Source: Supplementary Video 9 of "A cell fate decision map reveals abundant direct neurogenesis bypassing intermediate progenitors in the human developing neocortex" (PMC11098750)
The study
The authors film progenitors in slices of human fetal frontal cortex and in cerebral organoids, then fix and immunostain the same slices (SOX2 for radial glia, EOMES for intermediate progenitors, NEUN for neurons). Matching live and fixed images lets them assign fates to the filmed cells and map how bRG cells divide.

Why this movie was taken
It is an example of the live part of this method in fetal tissue (gestational weeks 14-18; exact age not stated for this movie). The slice, about 300 µm thick, was infected with a GFP retrovirus; no drug treatment is mentioned. Single grey-scale panel: white is GFP, which marks infected cells and their shape, not their fate. The caption calls the filmed cell a bRG cell. Spinning-disk imaging, 20x objective, maximum projection of an 80-100 µm stack. The printed clock runs from 17:30 to 43:45, most likely hours:minutes, about 15 min per frame (inferred). Scale bar 20 µm. Tissue orientation is not stated.

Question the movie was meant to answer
How does the labelled progenitor behave over time, and which cells present at the end come from it?

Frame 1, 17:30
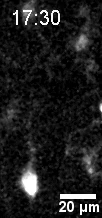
The filmed cell is a basal radial glial (bRG) cell, by the caption, in a living slice of human fetal frontal cortex. In earlier work, bRG cells were shown to arise from apical radial glia, lose their attachment to the ventricle and settle mainly in the outer subventricular zone. They usually keep one or more long processes, often a basal fibre toward the pia that newborn neurons can migrate along. Many make a fast jump of the cell body, mitotic somal translocation, just before dividing, and their daughters can be new bRG cells, intermediate progenitors or neurons. The film tests which of these behaviours this cell shows and which later cells descend from it; fate itself would need SOX2, EOMES and NEUN staining.

At 17:30 the cell looks like it is in interphase: its GFP-filled body is elongated, about 9 by 14 µm, and tapers into a single faint process that can be followed for some 15 µm or more before it sinks into background. It has not rounded up as a dividing cell would. The process is probably basal, but unstated tissue orientation leaves that open. Dimmer labelled cells or fragments lie nearby, and a bright one sits at the field's edge, so lineage must be traced continuously rather than assumed from proximity.

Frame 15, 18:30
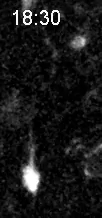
The bRG cell stays in interphase and strengthens its one visible process, while its soma creeps only slightly toward it. At 17:30 the process was a broken, faint trail. By 18:00 its base is a solid GFP-filled taper, and by 18:30 it is a continuous shaft traceable for about 20 µm. Cytoplasm is probably flowing into an existing, microtubule-supported process that is thickening. A much fainter, curving strand lies tens of micrometres ahead on the same general line and is probably the distal part of this process, so the fibre is likely far longer than its bright base and I would not claim tip growth. Part of the gain could also be the process lying more favourably in the imaged volume.

The soma's centre moves about 3 µm in the hour and its rear end about 2 µm, a slow creep with some reshaping rather than a jump. In earlier work, mitotic somal translocation carried the soma tens of micrometres in about an hour. With no rounding either, nothing yet shows that division is imminent.

The bright neighbour at the field's edge has left view, so it can no longer be tracked.

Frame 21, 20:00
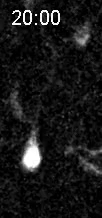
The bRG cell has begun translocating its soma along its process. Until about 19:30 the rear advances only slowly while GFP-filled cytoplasm widens the process base and briefly forms a varicosity ahead of the soma. The whole body then advances, by roughly 3 µm in one 15-minute step and 7-8 µm in the next, and its rear end keeps up this time. The dim neighbouring cell hardly moves, so tissue drift is not the cause. The visible far end of the process stays in about the same place as the shaft shortens, as if the soma were moving along an anchored track.

In earlier work, interphase nuclear movement in apical radial glia relied on microtubules, dynein and Lis1, whereas mitotic somal translocation of bRG cells depended on ROCK and non-muscle myosin II (PMC6710321). This burst could be an interphase movement or the start of mitotic somal translocation. The body is now a compact teardrop, neither fully rounded nor divided, so its shape does not yet decide between them.

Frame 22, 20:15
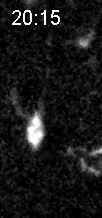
The bRG cell's translocation accelerates: its soma advances about 14 µm in this single 15-minute step, nearly twice the last one. The rear end advances almost as far as the front, so this is whole-body movement rather than stretching. Neighbouring labelled processes stay nearly in place, ruling out drift. The soma has moved over the stretch occupied by its shaft at 20:00. A very faint strand still runs ahead of it and now lies straighter, a few micrometres to the side of its earlier bowed course, as if the process were kept but pulled taut. A second, oblique strand leads from the soma's front to a dim labelled patch that has sat beside the process since the start, so it more probably belongs to a neighbour than to a branch of this cell.

The speed now fits mitotic somal translocation better, though a fast interphase jump remains possible. The body is spindle-shaped with a narrowed rear, perhaps where actomyosin squeezes it forward, and has not rounded up. Its uneven GFP and small leading lobe probably reflect cytoplasm packed around the nucleus; they do not show cytokinesis, because the body remains continuous.

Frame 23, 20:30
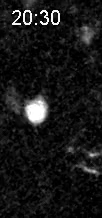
The bRG cell appears to be finishing its translocation and rounding up for mitosis. In one 15-minute step its soma advances roughly another 11 µm, and the spindle-shaped body becomes a nearly round one about 13 µm across. The rear moves farther than the front, so the cell shortens and widens as it arrives. Such rounding is typical of mitotic entry: cortical actomyosin stiffens and osmotic pressure swells the cell, making room for a spindle. Translocation straight into rounding now strongly favours mitotic somal translocation over an interphase jump.

GFP looks more even, probably because the body is thicker and, perhaps, because nuclear envelope breakdown has mixed its contents; near-saturation limits that reading. Chromosomes are unlabelled, so the mitotic phase is unknown, and no furrow is visible.

A small dim cap persists at the leading side. The process ahead of it is now barely above background and not clearly joined to the soma; it may have thinned below detection rather than retracted. The brighter dim material at the cell's flank is the neighbouring patch, not this process.

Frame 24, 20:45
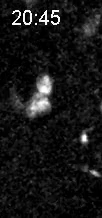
The bRG cell has apparently divided: the round body of 20:30 is replaced by two adjoining GFP-filled bodies, one centred about 13 µm ahead of the mother's position and one about 3 µm ahead of it, with a sharp constriction between them. This completes the sequence expected of mitotic somal translocation. The fully round stage lasted under 30 minutes, so early mitosis probably began while the soma was still moving.

The bodies' centres lie 10-11 µm apart, roughly along the direction of travel, so the cleavage plane is close to perpendicular to the translocation path. Dim material still spans part of the gap, so abscission may be incomplete.

The leading daughter is compact, while the trailing one is broader and irregular, probably still reshaping after furrowing, but their projected areas are nearly equal. Both are dimmer and patchier than the mother, as expected from thinner bodies re-forming nuclei; fragmentation by cell death is less likely but needs survival to exclude. Neither shape nor division angle reveals fate, and it is unclear which daughter inherits the process.

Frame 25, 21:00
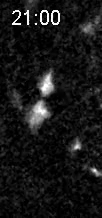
The bRG cell's two daughters are separating and beginning to repolarise, as expected when cells leave mitosis, flatten out of rounding and rebuild an interphase microtubule array. The distance between their centres grows from 10-11 to about 16 µm, mostly because the trailing daughter shifts and stretches back along the mother's path while the leading one stays nearly in place. The dim bridge of 20:45 has given way to a narrow dark gap, so cytokinesis looks far advanced; a thin midbody connection could still lie below detection.

The leading daughter now tapers to a point in the direction of travel, where the mother's process lay. It may have inherited that process or be regrowing one, but no continuous fibre is visible. The trailing daughter extends a broad, dim taper rearward, so the sisters point in opposite directions. Both remain intact, which weakens the cell-death alternative.

A small labelled body nearby also shifts several micrometres, but other labelled structures move much less, so uniform drift does not explain the separation.

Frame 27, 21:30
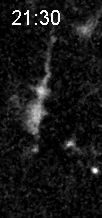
The leading daughter now appears to carry the mother's process, which is refilling with GFP-labelled cytoplasm as the cell returns to interphase. A faint strand ran ahead of it at 21:15. By 21:30 this is a continuous shaft of roughly 25-30 µm with a small swelling far along it. It appears along most of that length within half an hour, on the line of the faint strand seen ahead of the mother at 20:15-20:30, which favours a thinned process kept through mitosis over new growth. In earlier work, the upper daughter of most bRG divisions kept the basal process (PMC6710321); inheritance alone does not fix fate.

The leading soma shrinks and sits about 3 µm back toward its sister, probably as cytoplasm enters the shaft, and puts out short side protrusions. The trailing daughter stays broad, with a small labelled spot in line behind it, perhaps a swelling on a rear process.

Dim signal again spans the gap between the sisters, so the separation at 21:00 does not establish abscission; overlap in projection could also explain it.

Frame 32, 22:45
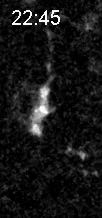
The two daughters stay in contact and reshape without migrating, as expected of early interphase cells rebuilding their cytoskeleton. The pair covers the same stretch of about 30 µm for over an hour, and dim signal persists between the cells. This fits close apposition or delayed abscission, which cytoplasmic GFP cannot separate.

The leading daughter keeps the forward process: the shaft holds the same course and basal bend, which supports inheritance of an anchored fibre. By 22:45 it is thinner, dimmer and beaded, so the earlier refilling was partly transient; focus could contribute.

The trailing daughter briefly links by a thin strand to the spot behind it at 21:45, supporting a short rear process. That process fades by 22:15, probably retracted. Meanwhile a lobe builds on one side where the daughters meet, and it narrows to a pointed protrusion by 22:45, probably exploratory; which daughter makes it is unclear. GFP concentrates in three patches along the pair, perhaps as cytoplasm flanking a nucleus; with no new rounding, these are not evidence of a third cell. Fate remains open.

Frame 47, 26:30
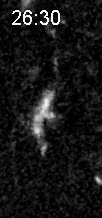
The two daughters are polarising in opposite directions while staying in contact, with no net migration of either soma. They lie elongated along the mother's path, and at 25:15 their outlines separate well enough to support two cells rather than three.

The leading daughter keeps the forward process on much the same course until 26:00. From about 24:00 to 25:00 the last 8-9 µm next to the soma fade almost to background, then return on the same line, and the fibre looks broken again at 26:30. Because it returned once in place, thinning below detection is more likely than retraction. A side protrusion with a bright swollen tip appears to arise from this cell's rear end at 25:15, so the lobe at the sisters' junction at 22:45 was probably also this cell's.

The trailing daughter grows a rear process: a stub at 24:30, a thin strand of roughly 13-14 µm at 25:15, then a shorter, thicker extension that ends in a swelling by 26:30. This probably reflects microtubule-supported outgrowth with partial retraction as the cell samples its surroundings. Distinct shapes do not establish distinct fates, since both progenitors and young neurons can carry such processes.

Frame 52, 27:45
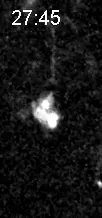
The two daughters abruptly pull in their rear process and pack together, ending hours of elongation. Until 27:15 they change slowly, with the trailing daughter's rear process dimming and shortening; within the next 30 minutes that process is almost gone. The pair's full length, rear process included, falls to a little under 60% of its 26:30 value, while the bodies alone shorten by only about a fifth and widen. Actomyosin contraction and loss of adhesion are probable causes.

The side protrusion is the centre of the change. It swells into a bright, compact lobe by 27:30 and is the brightest, rounded part of a three-lobed, near-saturated cluster by 27:45. The neighbouring signals and background do not brighten comparably, so cytoplasm, and perhaps a cell body, is probably gathering into that lobe. Three lobes still do not prove three cells, and I can no longer assign each to a daughter. A second mitosis only about 7 hours after the first is unlikely in slow-cycling bRG progeny; early blebbing death or temporary rounding are both possible, and later survival should decide.

The forward fibre is continuous again at 26:45 and keeps its course, so the break at 26:30 was not retraction. By 27:45 it is faint and its join to the soma is unclear.

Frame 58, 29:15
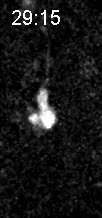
The daughters survive their compaction and begin to repolarise, mainly along the forward fibre. At 28:00-28:15 they are packed so tightly that their outlines merge, but by 28:15 the cluster tapers straight into the fibre, settling the join that was unclear at 27:45. From 28:30 GFP-filled cytoplasm pushes into the fibre's base, which swells by 29:00 and forms an elongated lobe by 29:15, joined by a narrower neck to a large rounded body. The rear edge hardly moves, so this is extension rather than translocation of the pair. The forward lobe may be the fibre-bearing daughter's soma squeezing forward from its sister, or just a cytoplasm-filled dilation; without a nuclear label I cannot tell.

The earlier side protrusion has not withdrawn as a thin process: the lobe it swelled into is continuous with the large rounded body, so cell contents have moved to that side. A new protrusion appears at 28:30 on the opposite flank, sharpens, broadens, then becomes a compact lobe almost pinched off by 29:15. It is probably a remodelling process or a bleb, not evidence of a third cell.

Ordered regrowth and an intact fibre weaken the early-death reading and favour temporary contraction, although continued blebbing would revive it.

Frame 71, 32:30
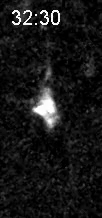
The two daughters keep remodelling in place, without migrating or dividing again. The cluster occupies nearly the same stretch along the fibre at 29:15 and 32:30, while its internal shape changes within each half hour. The forward lobe narrows into a taper by 29:45, then gives way to a broader, dim region by 30:15, so it was more likely a transient cytoplasmic dilation than a soma squeezing ahead.

The side lobe rejoins the main body as a pointed protrusion, broadens, then thins by 32:00, supporting remodelling over a third cell. The brightest body lengthens along the fibre axis from 31:00 to 32:00; by 32:30 the brightest signal lies farther forward and sideways, leaving a dimmer rear taper. This probably reflects actomyosin-driven flow or the sisters sliding over each other, which a projection of cytoplasmic GFP cannot separate.

The forward fibre keeps its course, although its basal join fades intermittently. With no lasting fragmentation almost five hours after the compaction, early death is now less likely.

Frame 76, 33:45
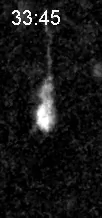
The daughters draw in their side protrusion and realign along the forward fibre, restoring a bipolar outline. The pointed protrusion shortens at 32:45 and is gone by 33:00. By 33:45 the pair is about a third longer, mostly through a dim forward region that now tapers into the fibre. The rear edge barely moves, so this is elongation rather than translocation. The fibre is a continuous thin strand again from 32:45 and runs beyond the readable field, so its earlier faint join was not detachment.

A compact bright body next to a dimmer, elongated one is the simplest reading: dim signal shows ahead of and behind the bright part at 32:45, then ahead of and beside it at 33:45. The dim cell is probably the fibre-bearing daughter, with its sister lying against its rear. Uneven thickness within either cell could look similar, so this assignment is provisional.

A faint oblique strand leaves the rear at 33:30 and is only a stub by 33:45, probably a brief exploratory process. Neither daughter rounds up or fragments.

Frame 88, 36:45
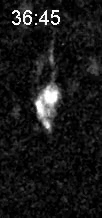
The two daughters resolve again into a forward, fibre-bearing cell and a rear cell, still in contact and without net migration. From 34:15 to 34:45 the dim forward region brightens and widens, and by 36:45 it is a compact body tapering into the fibre. This supports the provisional assignment at 33:45. The brightening probably reflects cytoplasm gathering as that soma thickens, since neighbouring signals do not brighten comparably.

The rear daughter changes more. Its GFP thins into a V around a dimmer, rounded area at 35:15, perhaps its nucleus or a gap between the sisters, then forms a curved band along the pair's flank that ends in a rear point by 36:45. It again sends out an oblique rear process. This reaches farthest at 35:15-35:30, when a broken strand leads to a faint spot about 20 µm from the body, is shorter at 35:45 and is gone by 36:15, consistent with repeated exploratory outgrowth.

The inherited fibre holds its course, with intermittent swellings. A dim patch has sat beside it since about 27:45, probably part of a neighbouring cell; from 36:00 it brightens and looks strand-like by 36:45. This could be a neighbour's process or a new forward process from the rear daughter reaching toward it, but its connection is unclear. Neither cell rounds up to divide.

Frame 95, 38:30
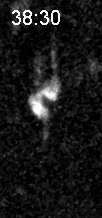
The two daughters partly peel apart, and the rear one takes on a more bipolar form while both somata stay roughly in place. Until 37:30 they press together above a dim, tapering rear region. That region narrows by 38:00, and at 38:15 a dark cleft opens between a forward, fibre-bearing body and a slender rear one. By 38:30 the cleft is wider but dim-to-bright signal still joins them on one flank, so they remain in contact or overlap in projection. Loss of adhesion along part of their interface, with cytoskeletal contraction of the rear cell, is the probable cause.

The rear daughter's taper becomes a beaded tip at 38:15, then a thin rear process at 38:30, as its soma shortens. The faint strand beside the inherited fibre recurs throughout and meets this daughter's forward end at 37:30 and 38:15, although its base is dim at 38:30. It could be a second forward process of the rear daughter. But it runs to the dim patch that was there hours earlier, so a neighbour's process touching this cell would look the same. The fibre-bearing daughter dims and tapers further into its fibre. Neither rounds up to divide.

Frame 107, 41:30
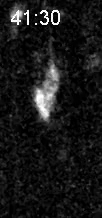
The two daughters separate briefly, then press together again, and the fibre-bearing one stretches forward along its inherited fibre. At 39:00 a narrow dark line divides two compact bodies and the flank bridge of 38:30 is gone, which strengthens the two-cell reading, although a thin midbody link could still go undetected. By 39:30 they adjoin again, so the peeling was a reversible loosening of contact, not dispersal.

From 40:00 GFP shifts into the fibre base, which is a bright band by 40:30. By 41:30 the forward daughter is a dim spindle tapering into the fibre, with its rear still alongside its sister. This is elongation, probably cytoplasm and perhaps the nucleus moving forward, rather than whole-cell translocation.

The rear daughter stays in place. Its rear process reaches farthest at 39:30, shows again at 40:30 and is gone by 41:30, so it looks exploratory. The second forward strand meets its body at 39:00, fades by 39:30, meets it again at 40:00-40:30, then leaves only the faint patch that preceded it. This on-and-off contact fits either an exploratory process of the rear daughter or a neighbour's process beside it. Neither cell rounds up, and fate remains open.

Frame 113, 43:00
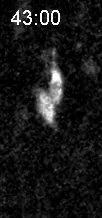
The fibre-bearing daughter draws its rear out from beside its sister and compacts toward its inherited fibre, so the two cells now overlap mainly end to flank. At 41:30 its dim rear lay along much of the sister. From 42:15 to 42:30 a notch between them deepens, and by 43:00 the forward cell is a short spindle with a bright front. Its front does not advance, and a small shift of the pair is shared by a neighbouring cell, so this is rear retraction rather than translocation. Actomyosin contraction at the rear probably pushes cytoplasm forward; the dimmer area behind the bright front may be the nucleus.

The rear daughter stays a narrow, bright body until 42:15, then broadens and dims, as if relaxing and spreading. It puts out only a faint rear stub, most visible around 42:30.

The sisters still touch or overlap, so separation remains partial. The inherited fibre persists, and neither cell rounds up for division or fragments. These shapes leave fate open.

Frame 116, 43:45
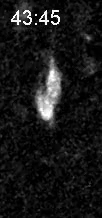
The two daughters close up again, still in place, so the film ends 23 hours after division with a sister pair that has neither dispersed nor divided again. After 43:15 the notch between them partly fills as their facing ends overlap more, which fits another reversible change in contact.

In the rear daughter, GFP gathers at its rear end from 43:15 and stays there as a bright cap with a faint stub behind, probably cytoplasm pooling behind the nucleus. The fibre-bearing daughter keeps its bright front until 43:30, then evens out and tapers more gradually into the inherited fibre, which is readable only near its base. The dim area I suggested was its nucleus at 43:00 shifts and blurs from frame to frame, so that reading is weak.

Continuous tracking supports these two cells as the bRG cell's progeny, although their individual outlines were sometimes lost. One apparently inherited its fibre, but whether either is a progenitor or neuron requires SOX2, EOMES and NEUN staining.

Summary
Basal radial glia build the human cortex by dividing away from the ventricle, often after a fast jump of the soma along a process. From 17:30 to 19:30 this bRG cell stayed in interphase while its forward process filled with GFP-labelled cytoplasm. Between 19:30 and 20:30 its soma travelled about 35 µm along that process, peaking at about 14 µm per 15 minutes, and then rounded up. By 20:45 it had divided into two daughters of similar size, aligned with its path. This sequence fits mitotic somal translocation, which in other work required Rho-ROCK-myosin II activity (PMC7892903); force was not tested here.

The forward process was visible again ahead of the leading daughter by 21:30, on the line of the mother's faint strand, so that cell probably inherited it. Both daughters stayed elongated until about 27:15, then packed together by 27:45 as one side protrusion filled and rounded, and repolarised from 28:30. They repeatedly extended and withdrew short processes, loosened contact at 38:15-39:00, and pressed together again by 39:30. At 43:45 they remained close to their birthplace, without visible death, lasting dispersal or another division.

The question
The movie answers the question partly. Behaviour is clear: the progenitor translocates (19:30-20:30), rounds up (20:30) and divides (20:45), and its progeny remodel in place for 23 hours.

Lineage is fairly clear. The simplest reading is that the two touching cells at 43:45 are its daughters; two bodies are best resolved at 20:45-21:00, 25:15, 39:00 and 43:00. Their outlines merged around 28:00, so which daughter became the rear cell rests on continuity of the fibre. The other dim labelled cells, including a patch that lay beside the pair for hours, cannot be assigned to this lineage.

Fate is not answered, because GFP shows shape only; SOX2, EOMES and NEUN staining of these two cells is needed.

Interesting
1. The mother's fibre appears to persist through mitosis, and the leading daughter keeps it to the end, although its base fades from view at times. I am fairly confident of this inheritance. The rear daughter may also grow a second forward process (37:30-40:30), but that strand runs to a dim patch already present by 27:45 and could belong to a neighbour. Membrane-targeted GFP with sparse, two-colour labelling and higher resolution could test both.

2. The sisters stay in contact or overlap for 23 hours, with reversible loosening. This is not inevitable: in another fetal slice from the same study, two sister somata moved tens of micrometres apart within about three hours of dividing. They could share signals such as Notch, adhere through cadherins, or remain joined by a midbody. Proximity is certain, but the cause is unknown. Midbody labelling, photobleaching of GFP in one sister, and Notch or cadherin perturbation would separate these options.

3. Seven hours after division the pair loses its rear process and gathers GFP into one side lobe within about 30 minutes, then repolarises from the same cluster. This could be a contractile pulse, a soma moving into a protrusion, transient stress or a response to local tissue. The event is clear, its meaning speculative. Nuclear, myosin and calcium reporters, low-dose blebbistatin, and comparison across many sister pairs and light doses could test it.

